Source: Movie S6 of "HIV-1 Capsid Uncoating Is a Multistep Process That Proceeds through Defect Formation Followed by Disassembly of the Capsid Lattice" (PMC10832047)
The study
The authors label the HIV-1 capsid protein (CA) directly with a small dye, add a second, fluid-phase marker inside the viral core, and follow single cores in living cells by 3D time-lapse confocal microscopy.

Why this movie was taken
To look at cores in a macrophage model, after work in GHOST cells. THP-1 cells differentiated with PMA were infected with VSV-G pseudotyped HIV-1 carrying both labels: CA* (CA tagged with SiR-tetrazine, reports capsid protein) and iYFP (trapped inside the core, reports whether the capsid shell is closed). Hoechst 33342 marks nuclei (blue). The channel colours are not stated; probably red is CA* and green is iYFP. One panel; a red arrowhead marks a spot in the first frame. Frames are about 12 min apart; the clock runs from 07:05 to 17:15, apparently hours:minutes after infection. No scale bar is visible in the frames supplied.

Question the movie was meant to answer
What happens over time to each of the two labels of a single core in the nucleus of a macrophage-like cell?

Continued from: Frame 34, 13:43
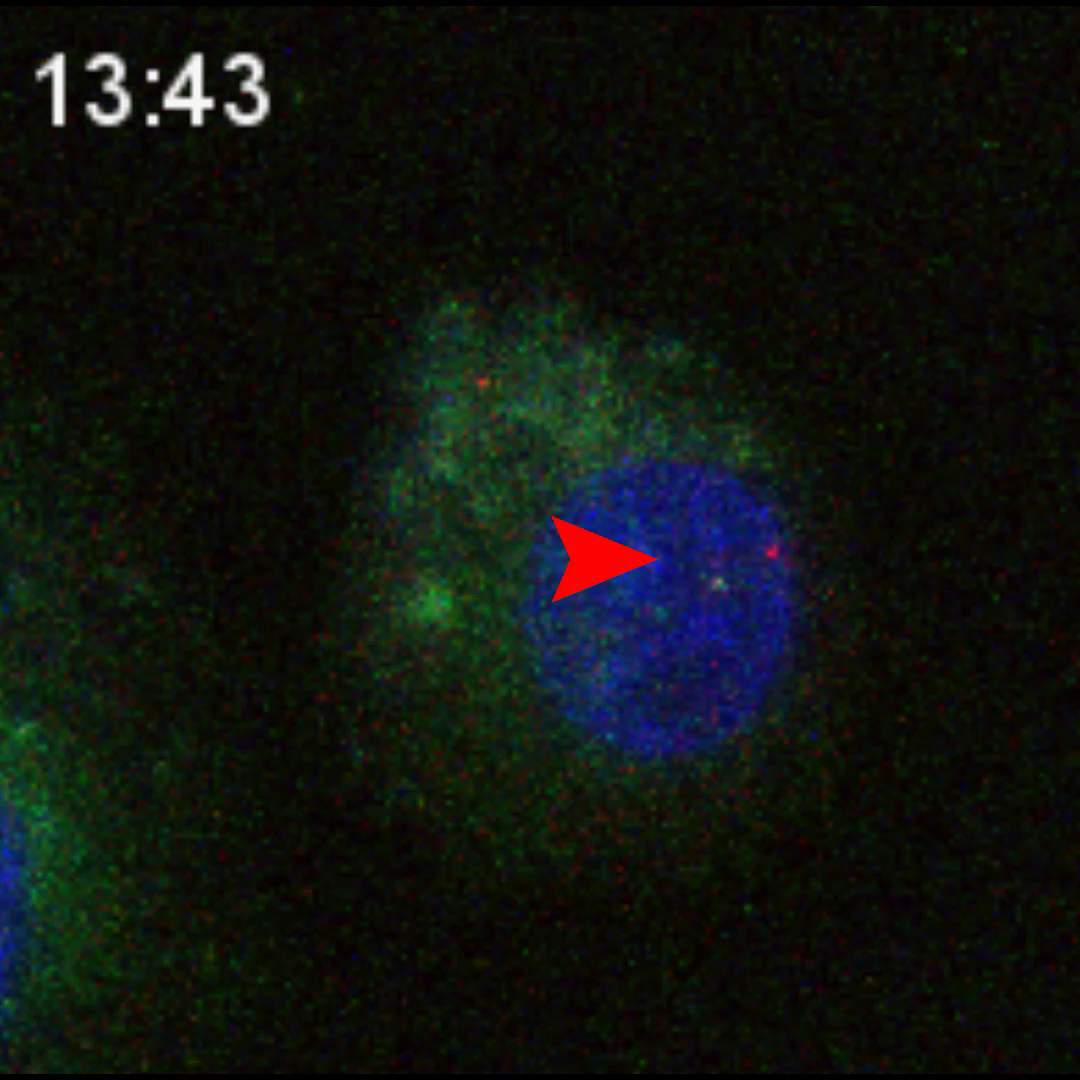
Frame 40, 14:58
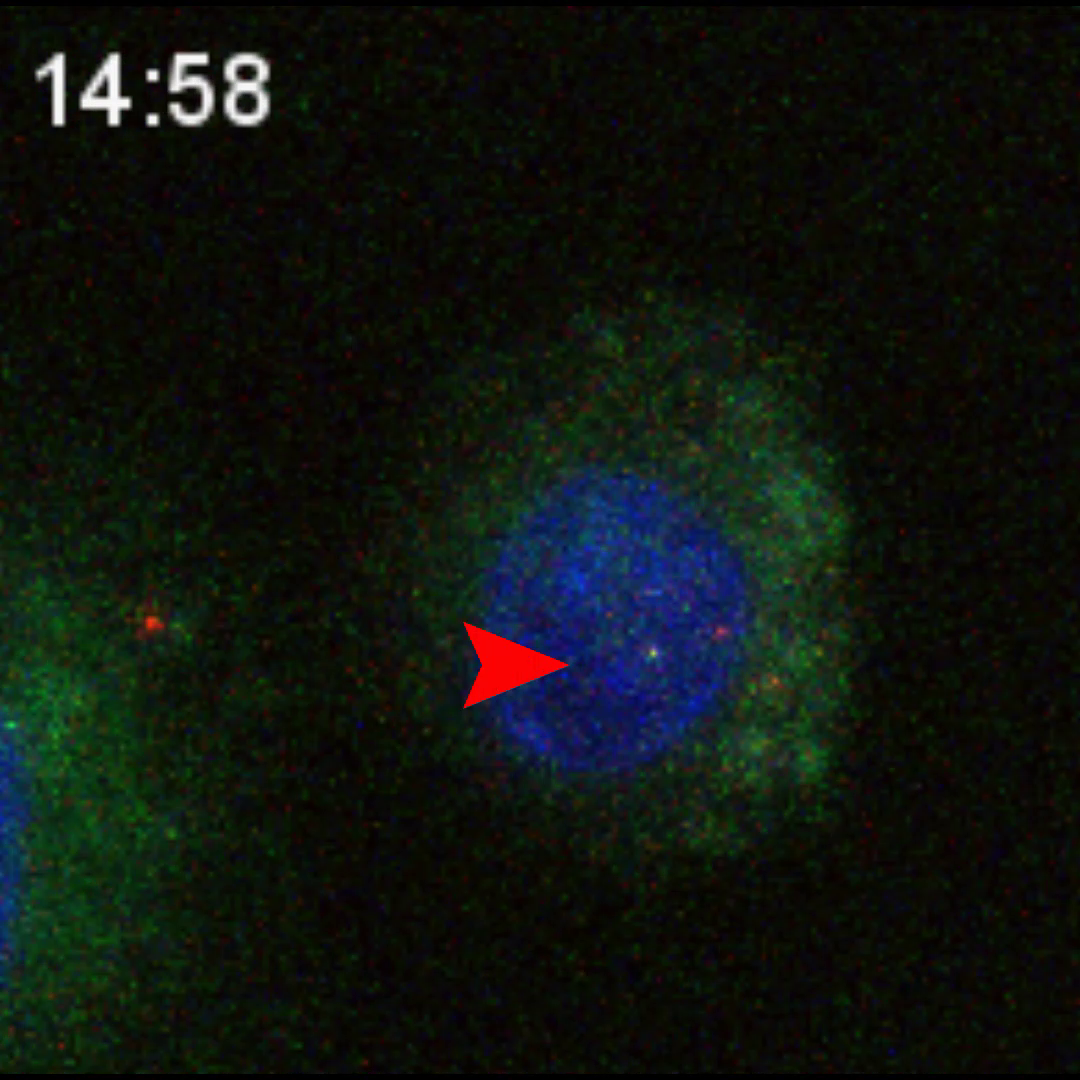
The marked core still has a closed shell 7 h 53 min after the first frame. iYFP dims at 13:55, is strong at 14:08 and 14:20, falls to its weakest so far at 14:45 while CA* stays clear, and recovers beside CA* by 14:58. A ruptured core should not refill, so the core has not emptied.

The nucleus swings roughly 50° one way by 14:20, fastest between 13:55 and 14:08, and the core and the iYFP-rich rim particle turn together. It then seems to turn partly back. Their separation shrinks at 14:33 and recovers by 14:58, so nuclear tilt probably explains the earlier narrowing too. By 14:58 the core sits differently relative to the nuclear centre, which again suggests roll, or some slow movement in chromatin.

The granular cytoplasm keeps sweeping around the nucleus in the original direction as the nucleus turns back, so the two can move independently. Other iYFP-rich particles lie within that cytoplasm, probably in endosomes, whereas the rim particle stays with the nucleus. This strengthens its case for attachment, though its slightly more inward position at 14:58 does not prove import.

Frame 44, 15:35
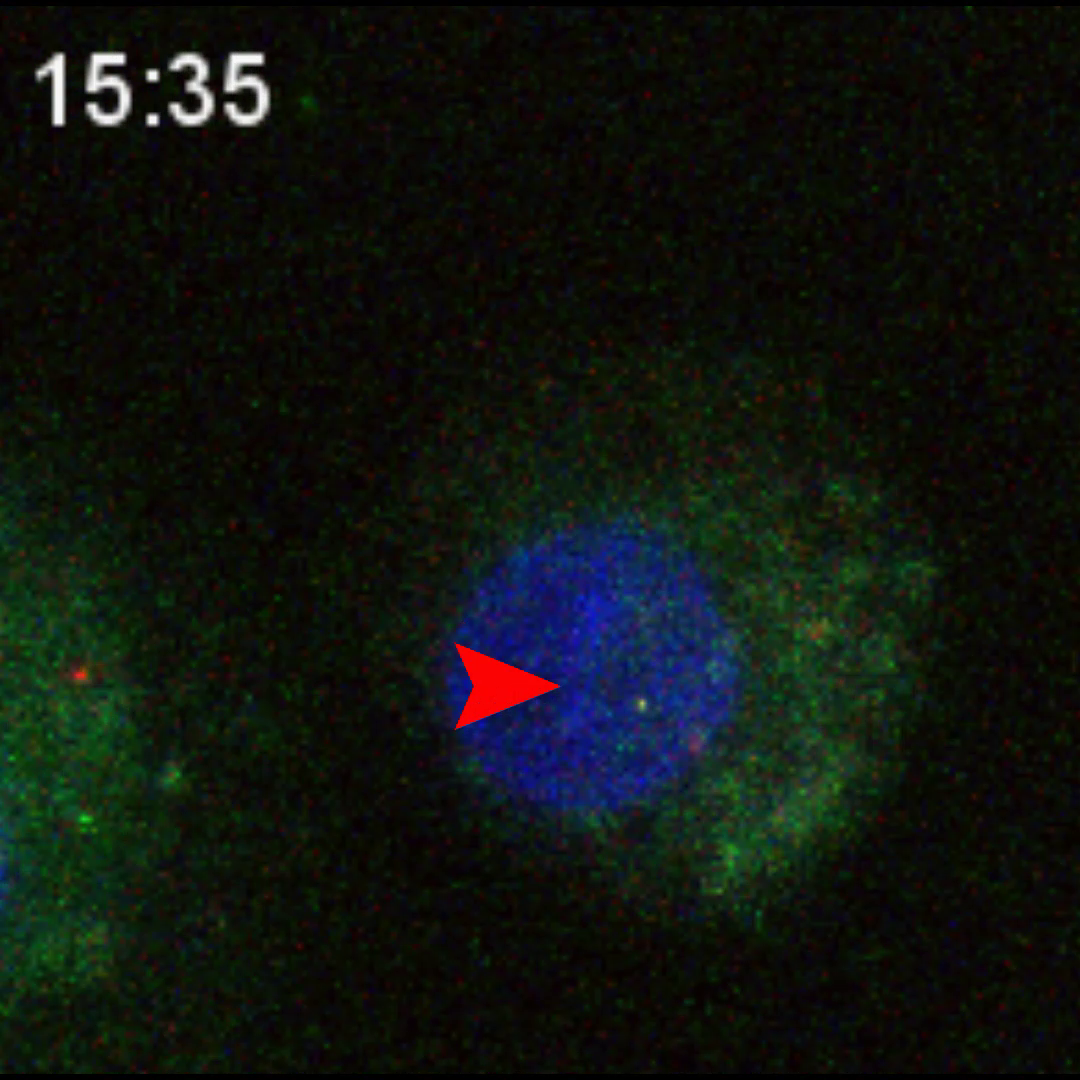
The marked core keeps its shell closed 8 h 30 min after the first frame, with iYFP and CA* together in one compact spot throughout and both near their average strength. Persisting this long in the nucleus implies that entry alone does not trigger opening here.

The nucleus rotates clockwise by very roughly 30°: the Hoechst-bright patch and the iYFP-rich rim particle swing the same way, fastest before 15:10. In that first step the core does not circle the nuclear centre with them, and the outline becomes rounder, so tilt or roll probably accompanies rotation; core movement within chromatin cannot be excluded. From 15:10 to 15:35, core and particle turn together by about 10–20°, as expected if both are attached.

The particle is again close to the rim, so its inward position at 14:58 was probably a tilt effect, not import. It looks fainter by 15:35, but one dim spell does not show iYFP loss. The granular cytoplasm sweeps clockwise mainly after 15:10, lagging the nucleus, which again suggests loose coupling between the two.

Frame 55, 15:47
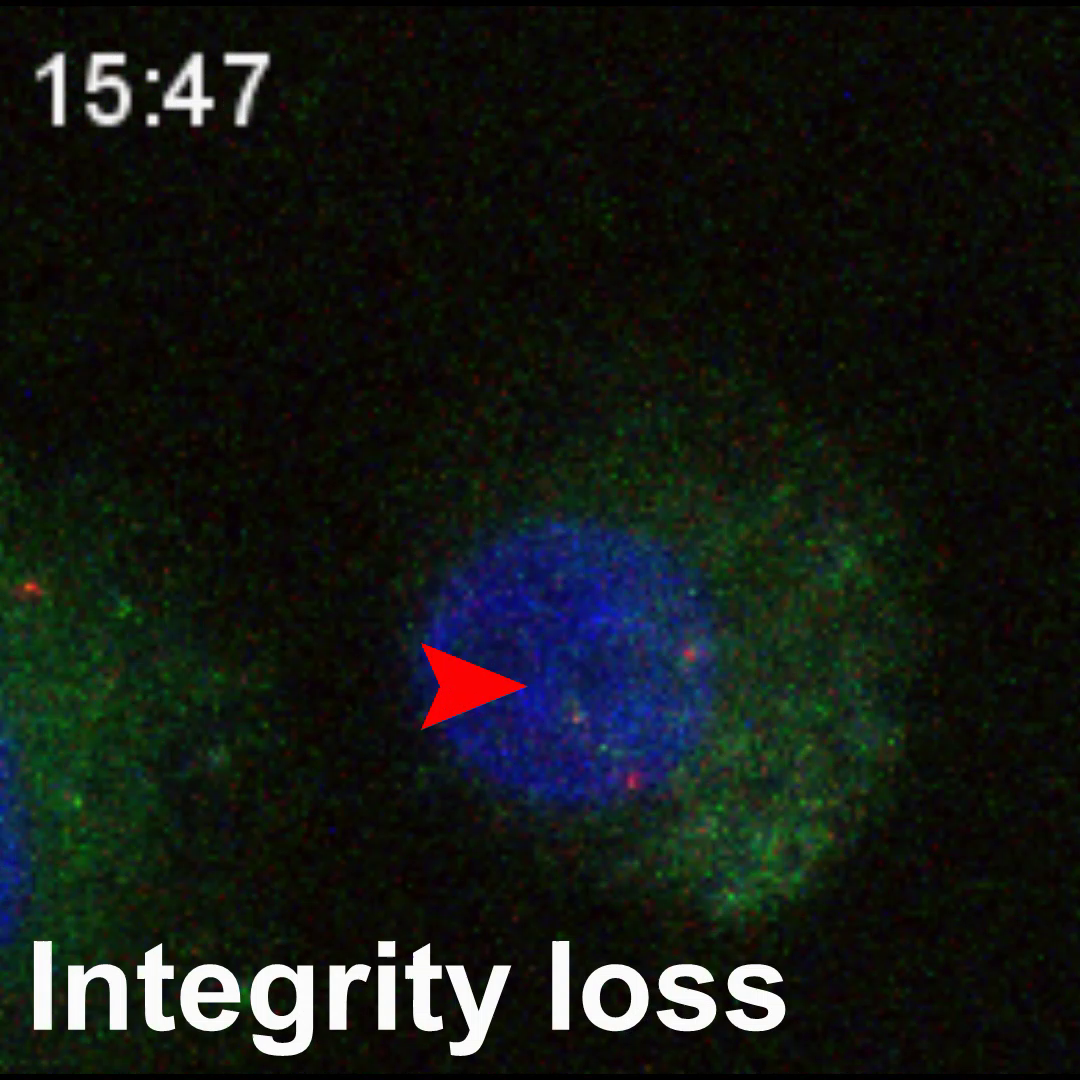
The marked core still holds its contents at 15:47, so its shell appears closed for a little longer. iYFP remains in the spot at close to its average strength. CA* is at its weakest so far, but only just below earlier dips that recovered. A free protein this small should escape quickly once a large enough gap forms, so iYFP still in place argues against a rupture that has already happened. The authors' integrity-loss label comes on over this image, yet the loss itself is not visible in it; if they are right about the timing, opening is imminent rather than complete. In other work, reverse transcription alters the capsid and can lead to its breakage (PMC8466977); no DNA is labelled here.

The nucleus keeps turning clockwise, and the core and the iYFP-rich rim particle circle with it, by roughly 60° and 30°. The core's larger swing suggests tilt as well, or some movement of the core in chromatin. The rim particle is bright again, so its dimming was not iYFP loss. Another iYFP-rich particle appears at the rim, probably arriving from the cytoplasm or entering focus.

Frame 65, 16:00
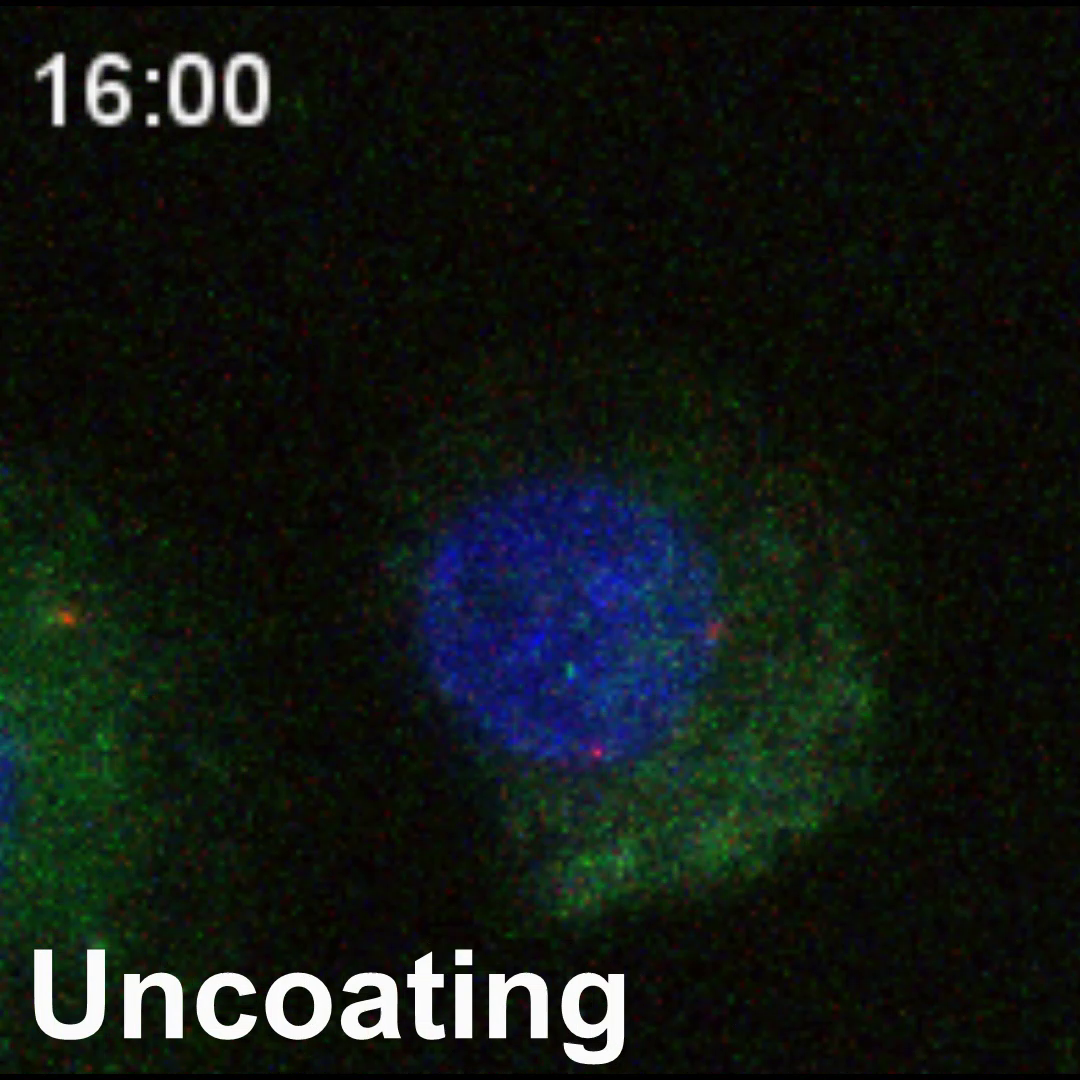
The marked core has now opened while keeping its capsid lattice. Between 15:47 and 16:00 its iYFP falls from near its usual strength to background, whereas CA* stays as a compact spot at about its usual strength. No earlier dip took iYFP anywhere near zero while CA* stayed clear. A free protein leaves quickly once a large enough gap forms, so loss within one 12-minute step fits a discrete rupture that leaves most CA in place. The authors' arrowhead still marks this spot under their integrity-loss label; their uncoating label then comes on over the same image, but CA* is still visible, so disassembly has not yet shown. One frame alone could be a detection failure, so iYFP must stay gone. The iYFP-rich rim particle stays clear, so a general loss of iYFP detection is unlikely. Growing viral DNA straining the shell is a possible cause, as other work suggests, but no DNA is labelled.

The nucleus turns slightly further clockwise, the rim particle by about 15°. The core keeps its distance from the nuclear centre, so opening does not visibly free it, while the granular cytoplasm sweeps the same way.

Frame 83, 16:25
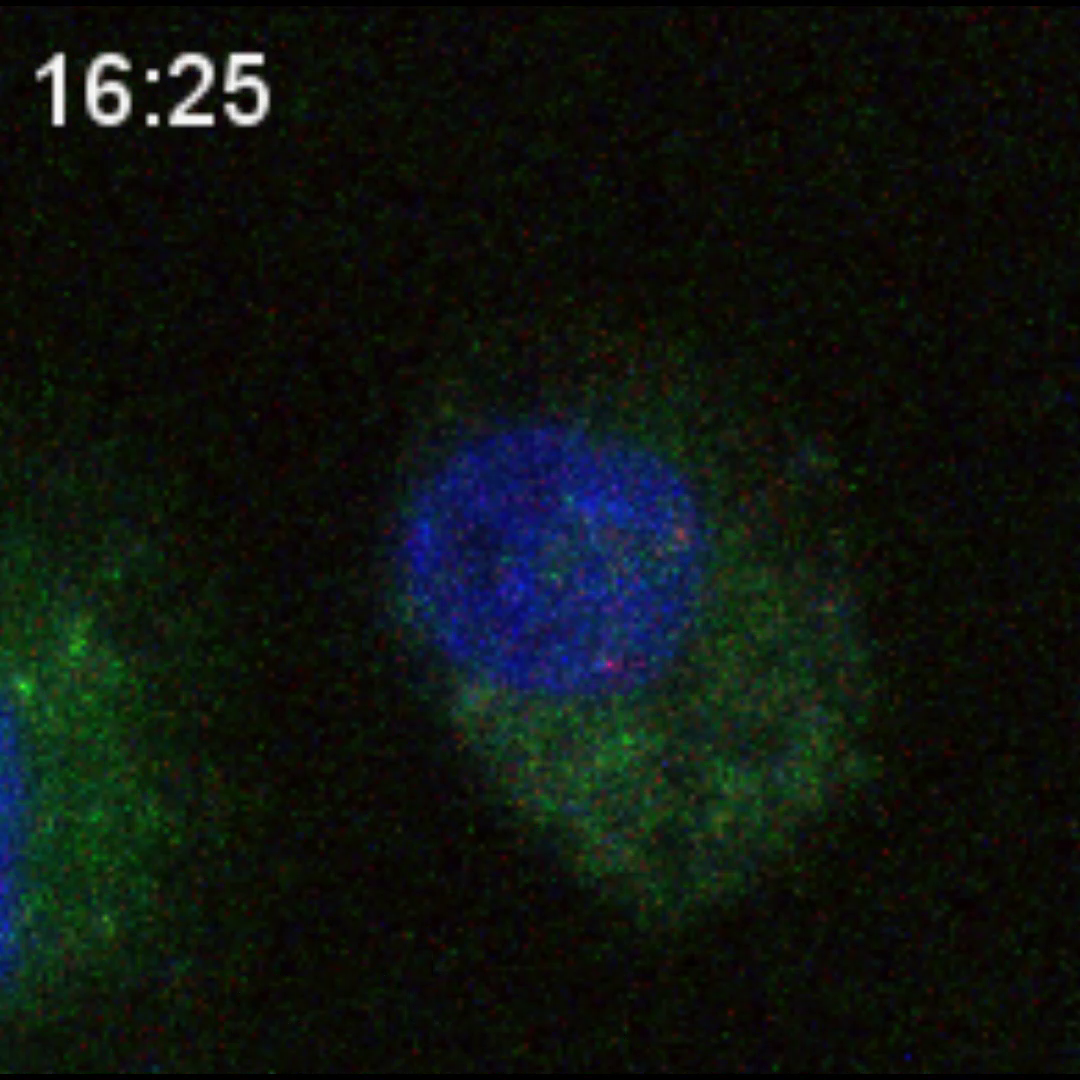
The opened core now loses its CA lattice: between 16:00 and 16:12 CA* fades from a clear spot to background, and at 16:25 it is still missing. iYFP has not come back either, which confirms the rupture seen at 16:00. Only faint specks no brighter than those elsewhere in the nucleus remain at the core's expected place. Opening and then uncoating thus fit within 25 minutes of 15:47. In HeLa nuclei, other work finds half of the CA signal gone about 8 minutes after a core ruptures (PMC13223229), which fits this pace. The viral genome and enzymes may still be there, unlabelled.

The core kept CA* at near its usual strength until 12 minutes earlier, so gradual bleaching is an unlikely cause, though it could have left focus. The iYFP-rich rim particle remains detectable, but it carries no CA* and so tests only iYFP.

The nucleus reverses, turning counterclockwise by about 20°, mainly before 16:12, and the rim particle follows. A second iYFP-rich particle lies near the rim at 16:25, consistent with the same turn, but it is not clear there at 16:12, so its attachment is unproven. Granular cytoplasm spreads around the nucleus in the opposite direction, again showing loose coupling.

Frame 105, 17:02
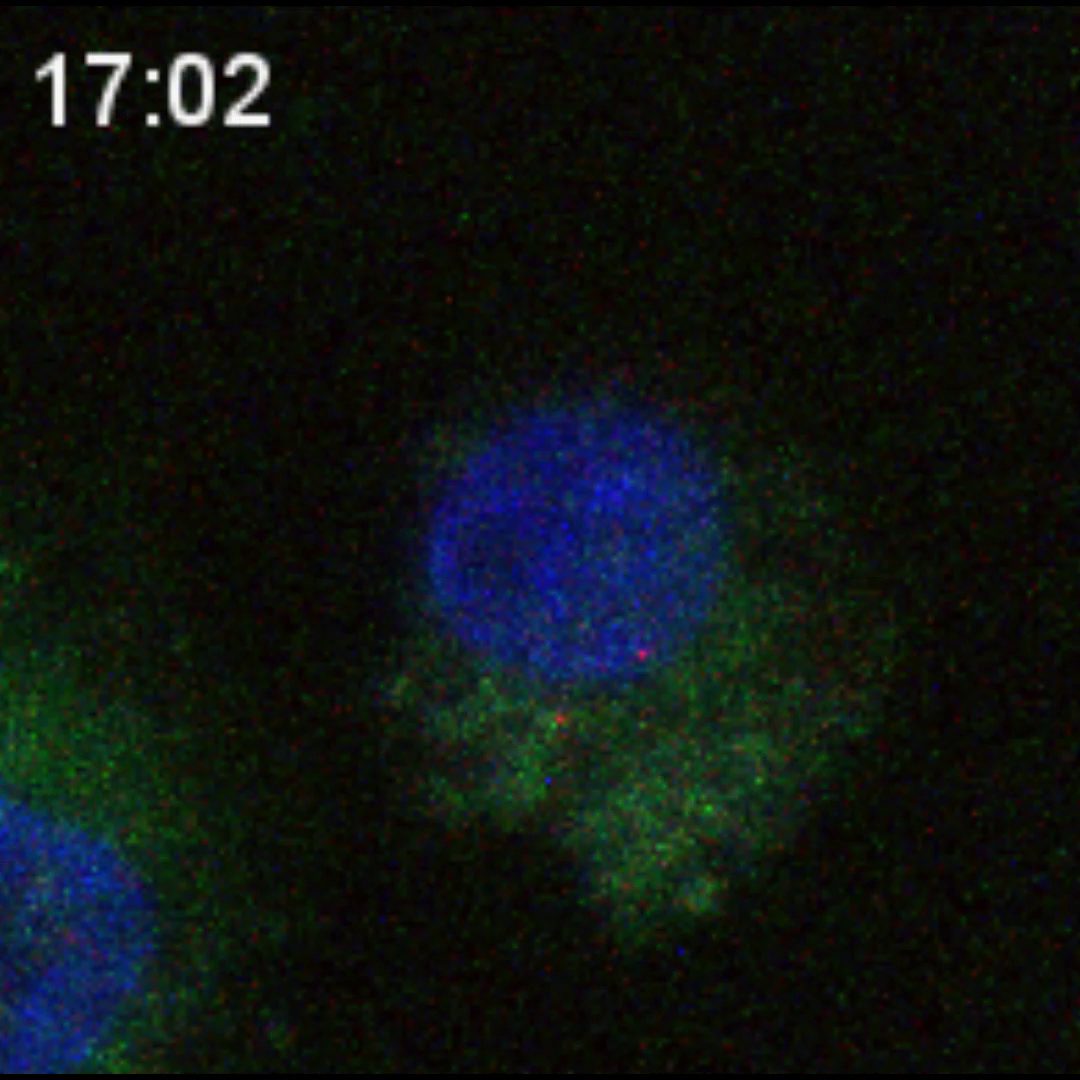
The marked core has not reappeared, so opening followed by loss of its CA lattice is now the best reading. Neither iYFP nor CA* forms a compact spot at its place in the chromatin in any frame up to 17:02, about 50 minutes after CA* was first lost at 16:12. This far outlasts the earlier dips and makes a brief focus error unlikely. The freed CA has probably dispersed too thinly to see; the viral DNA's fate is unlabelled.

Of the two iYFP-rich particles near the nuclear rim at 16:25, only the one facing the granular cytoplasm persists. It swings about 10° counterclockwise and then back, in the same directions as the probable nucleolus, so it is likely nucleus-attached. Its bright iYFP argues against general iYFP bleaching.

Other iYFP-rich particles come and go: a bright pair lies just outside the nucleus only at 16:37, and another lies in the cytoplasm at 17:02, which suits mobile, perhaps endosomal, virus. The cytoplasm also reshapes into two lobes.

